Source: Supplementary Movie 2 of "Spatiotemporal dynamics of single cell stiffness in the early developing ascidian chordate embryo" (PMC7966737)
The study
The authors use atomic force microscopy to map the stiffness of individual cells in living embryos of the ascidian Ciona intestinalis type A (Ciona robusta), from the fertilised egg to just before gastrulation, and use drugs and live imaging to ask what the stiffness depends on.

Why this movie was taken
It is live imaging of actin to set beside the stiffness maps of the animal hemisphere. No drug treatment is mentioned for it. Unfertilised eggs were injected with lifeact-GFP mRNA, then fertilised; lifeact-GFP labels actin filaments (green, bottom panel). The dye FM4-64 labels cell membranes (red, top panel). Both panels show the same confocal section through animal hemisphere cells, from the 76-cell stage; it looks like a side-on section, but the movie caption does not give its orientation. Frames are 3 min apart, with the clock printed from -15 to 0 min; the matching figure defines 0 min as the timing of cell division. Scale bar 10 µm. A white double-headed arrow is drawn on the last frame.

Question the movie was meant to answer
Does the distribution of actin filaments in these cells change over the minutes leading up to the timing of division, and if so, where and when?

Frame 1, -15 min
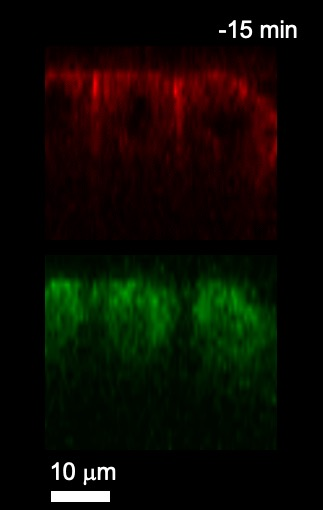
The animal hemisphere cells of this Ciona embryo form a single outer layer of prospective ectoderm, each with a free apical surface, lateral contacts with its neighbours and a yolky interior. Beneath the membrane, actin filaments and myosin form a cortex whose tension and thickness help set how stiff the cell feels to an AFM tip. In many animal cells the cortex is remodelled on entry into mitosis, so the movie asks whether actin shifts within these cells as division approaches, and to which surface.

Fifteen minutes before division, the cells appear to be in interphase with a flat apical side: FM4-64 traces a nearly level outer surface and two straight lateral contacts about 14 µm apart. The flatness may be partly imposed, because a faint FM4-64 layer continues at the same level beyond the right-hand cell, where the embryo curves away; it could be a mounting surface or an egg envelope. Dark, membrane-free patches inside all three cells are probably intact nuclei.

Lifeact-GFP is spread in a grainy pattern through the outer 10 µm or so of each cell, as bright 5 µm down as at the apical surface. It drops in strips about 3 µm wide along the contacts, wider than the membranes, so the probe may simply be sparse in that outer cytoplasm. The outer end of the left contact already carries a thin lifeact-GFP line within its strip; the right contact does not. Actin is therefore not visibly concentrated at the apical cortex yet, although unbound lifeact could hide a thin one. Both signals fade deeper in, probably from light lost in yolky cytoplasm, so basal actin cannot be judged.

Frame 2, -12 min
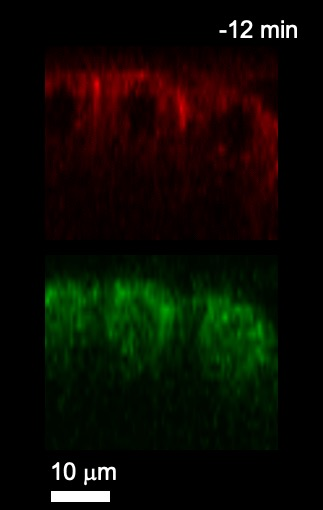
The outer surface of these cells is losing its level profile: it now dips at the contact between the middle and right-hand cells. The outer end of that contact and the right-hand cell's apical membrane sit about 2 µm deeper, while the left part of the sheet holds its level. The lifeact-GFP outline follows the same curve, so the cell surface really has moved. The right-hand cell may be starting to change its apical curvature, or the embryo may have tilted or shifted slightly; one interval cannot separate these.

Membrane-free patches are clear in all three cells, consistent with intact nuclei and cells not yet far into mitosis. Lifeact-GFP is not excluded from these regions, as expected if unbound probe enters nuclei, so much of the grainy interior signal is probably not filaments. Actin still forms no continuous apical band. The brightest lifeact-GFP is a streak inside the middle cell, between its probable nucleus and the right contact, rather than at a surface. The left contact keeps its thin line at the outer end, unchanged in strength, and the right contact still has none.

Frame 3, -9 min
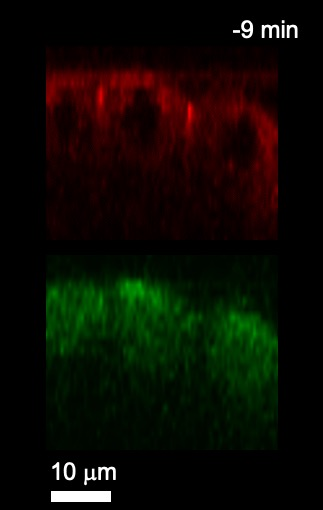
The middle cell is beginning to dome. Its apex holds its level while the outer ends of both lateral contacts sink, by about 1 µm on its left and 2 µm on its right, so its apical membrane now slopes into a groove beside the right-hand cell. That cell's whole surface has dropped a further 2-3 µm, and the contacts have shifted sideways by about 1 µm or less, so some tilt or drift of the embryo is probably mixed in. A faint FM4-64 layer stays at the original level above the sunken cell, and the middle cell's apex still lies against it. If that layer is a solid surface, the doming may appear as sinking edges because the apex cannot rise. Doming could reflect rising cortical tension or early rounding for mitosis, but the movie measures neither.

The middle cell's membrane-free patch looks wider, about 6 µm instead of 5; the nucleus may be swelling, or the section may now pass nearer its centre. Nuclei seem to persist.

Lifeact-GFP gives a first hint of apical contrast, with a patch about 5 µm wide under the middle cell's apex. The signal at the apical surface is no brighter on average; the signal a few micrometres beneath has fallen by about a fifth, including the streak on the right flank. The thin lifeact-GFP line on the left contact is slightly brighter, and the right contact's outer end shows a first weak signal. None of this yet forms a continuous cortex.

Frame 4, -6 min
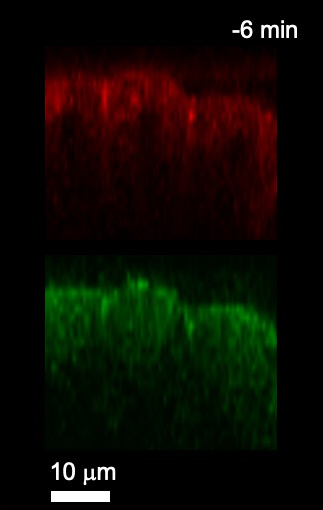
The animal cells now show actin filaments distinctly at their surfaces, about six minutes before division. Lifeact-GFP forms a thin, patchy rim along the apical cortex of all three cells, and the middle cell's apical patch from -9 min has persisted. The rim brightens by about a third in the two neighbours, but not in the middle cell, where it stands out because the signal beneath it keeps falling. The rim could therefore mean new filaments, or an old cortex unmasked as diffuse probe thins; better focus could sharpen it too.

The lateral contacts give stronger evidence of local gain. Both carry lifeact-GFP in the same place as the FM4-64 lines: the left one is brighter than at -9 min, and the weak signal on the right one is now a clear line. FM4-64 does not brighten there, so filaments are probably assembling or being recruited along the contacts.

The middle cell's dome has steepened: its apex stands about 1.5 µm above the left-hand cell and drops abruptly into the groove on its other side. The right-hand cell has stopped sinking and its outer shoulder has risen about 1 µm, so steady tilt alone does not explain the relief.

The membrane-free patches have become less distinct, with FM4-64 spots now above the middle cell's. Nuclear envelope breakdown on mitotic entry could do this, but so could nuclei leaving the section; no chromosome marker distinguishes them.

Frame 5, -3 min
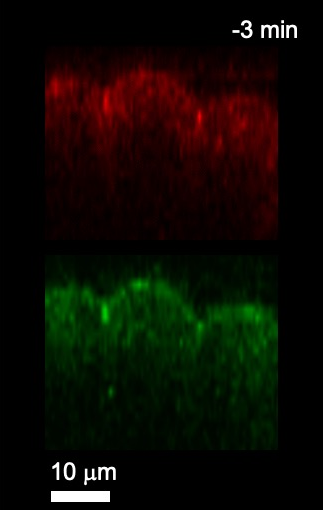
The middle cell is rounding up at its apical side, with actin filaments following the new curve. Its left shoulder has now sunk into a groove at the left contact, so the lopsided relief of -6 min has become a full dome, its apex about 4 µm above the left groove and 7 µm above the right. The left-hand cell's apex also curves down toward the shared groove. Because the surface falls on both sides of the apex, tilt cannot explain the shape. Partial rounding with apical expansion on mitotic entry is known from earlier blastula stages of another ascidian, Phallusia [PMC5319837].

Lifeact-GFP traces a more continuous rim over the dome, brightest at its apex. The rim itself is not brighter than at -6 min; the cytoplasm beneath it is dimmer again, so contrast has grown without a measured gain of apical actin. The left contact does gain: its lifeact-GFP line brightens by more than a third into a spot about 3 µm long, the brightest signal in the cells, while FM4-64 there hardly changes. The right contact brightens less. A second, smaller spot lies about 13 µm deeper in line with the left contact, possibly its basal end, though it is seen only here. Cortical contractility and mitotic pressure could together produce the rounding, but neither is measured.

The middle cell's membrane-free patch is no longer distinct, which fits mitotic entry without proving it. No cleavage furrow is visible; both grooves lie at existing contacts.

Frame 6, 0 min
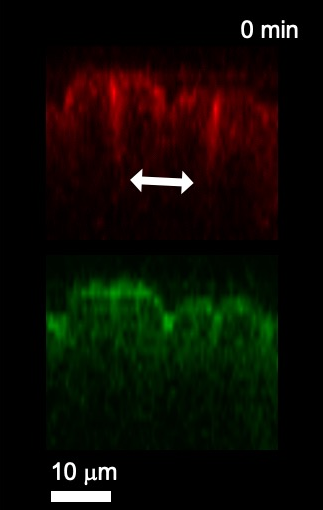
The middle cell is now dividing: a cleavage furrow has cut into the apical surface where the dome stood three minutes ago. FM4-64 still marks its two lateral contacts, longer than at -3 min and about 17 µm apart, and the new groove lies almost midway between them, above the arrow, which probably marks the division axis. The two future daughters are not level: the furrow tip lies about 5 µm below the left one's apex and 2-3 µm below the right one's. The left contact has risen flush with a plateau shared with the neighbouring cell, while the right contact has risen about 2 µm but still sits in a shallow notch between two domes. This supports reading the earlier doming as mitotic rounding.

Lifeact-GFP is concentrated at the furrow tip, the brightest signal in the frame, consistent with an actomyosin contractile ring, though myosin is not labelled. No membrane line extends below the tip, so the daughters do not look separated yet. A sharp step about 8 µm beyond the left contact, with bright lifeact-GFP at its base, suggests that the left neighbour is dividing too. The right neighbour only slopes away at the edge of the field, as it has since -15 min, and shows no clear furrow.

The apical rim persists across the taller surface and is slightly brighter than at -3 min, about as bright as at -15 min, with dimmer cytoplasm beneath. The spot at the left contact has weakened and merged with the rim, leaving a faint line along the contact.

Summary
Animal hemisphere cells of this Ciona embryo form an outer layer of prospective ectoderm, and the actin cortex under each membrane helps govern cell shape and stiffness. At -15 min the apical surfaces are almost level, perhaps partly flattened against a fixed layer above them. Lifeact-GFP is diffuse with no apical band, though a thin line already marks the outer end of the left contact. Membrane-free patches, probably nuclei, are clear by -12 min. From -12 to -9 min the surface loses its level profile, at first perhaps partly through tilt or drift. By -6 min actin is visible as a patchy apical rim and along both lateral contacts, while the probable nuclei become indistinct. At -3 min the middle cell is a full dome with grooves at both contacts, consistent with the partial mitotic rounding described in Phallusia blastulae [PMC5319837]. By 0 min a groove has cut into its apex between the two contacts, with lifeact-GFP concentrated at the tip. This is probably the cleavage furrow, in which an actomyosin ring would normally drive ingression. Separation of the daughters is not seen.

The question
Yes, actin distribution changes, but the movie answers only partly. The clearest local gain before division is at the contacts: the left one carries actin from -15 min and nearly doubles by -3 min, and the right one gains a weak signal at -9 min and a clear line at -6 min. An apical rim first shows as contrast at -9 min, is patchy at -6 min and more continuous at -3 min. In the middle cell the rim is no brighter than at -15 min, while the signal a few micrometres beneath falls by about 40% by -3 min. The rim may therefore be a cortex unmasked as diffuse probe declines, rather than one that gained filaments. At 0 min actin is focused at the furrow while the rim remains. The timing is good only to 3 min. Unbound probe, focus and drift could alter the apparent enrichment, basal cortex is not resolved, and three cells in one embryo cannot establish generality. Stiffness and contractility are not measured.

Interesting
First, surface relief is rearranged within 3 min: the left contact goes from a groove to the top of a plateau, and the right one rises but keeps a shallow notch. Daughters may press against neighbours as the furrow ingresses. I am moderately sure: a leftward drift of about 5-6 µm could make old contacts look like furrows, but the contacts had been moving slowly the other way and the arrow lies under the new groove. Faster volumetric imaging that tracks each contact would test it.

Second, a step beyond the left contact at 0 min, with bright lifeact-GFP at its base, suggests that the left neighbour divides almost synchronously along a similar axis. The companion surface movie shows adjoining animal cells dividing within a few minutes of one another, so confidence is moderate, although this cell is cut off by the field and the right neighbour shows no clear furrow. A wider field with labelled chromosomes and spindles would test it.

Third, the left contact's actin grows from -9 to -3 min and weakens by 0 min. It might reinforce adhesion during rounding, then be released. Confidence is low: it is one spot in one section, although lifeact-GFP at junctions in the companion movie also becomes more distinct over the 15 min before the same division. Imaging lifeact with cadherin and myosin reporters, and cutting contacts by laser at each stage, would test it.

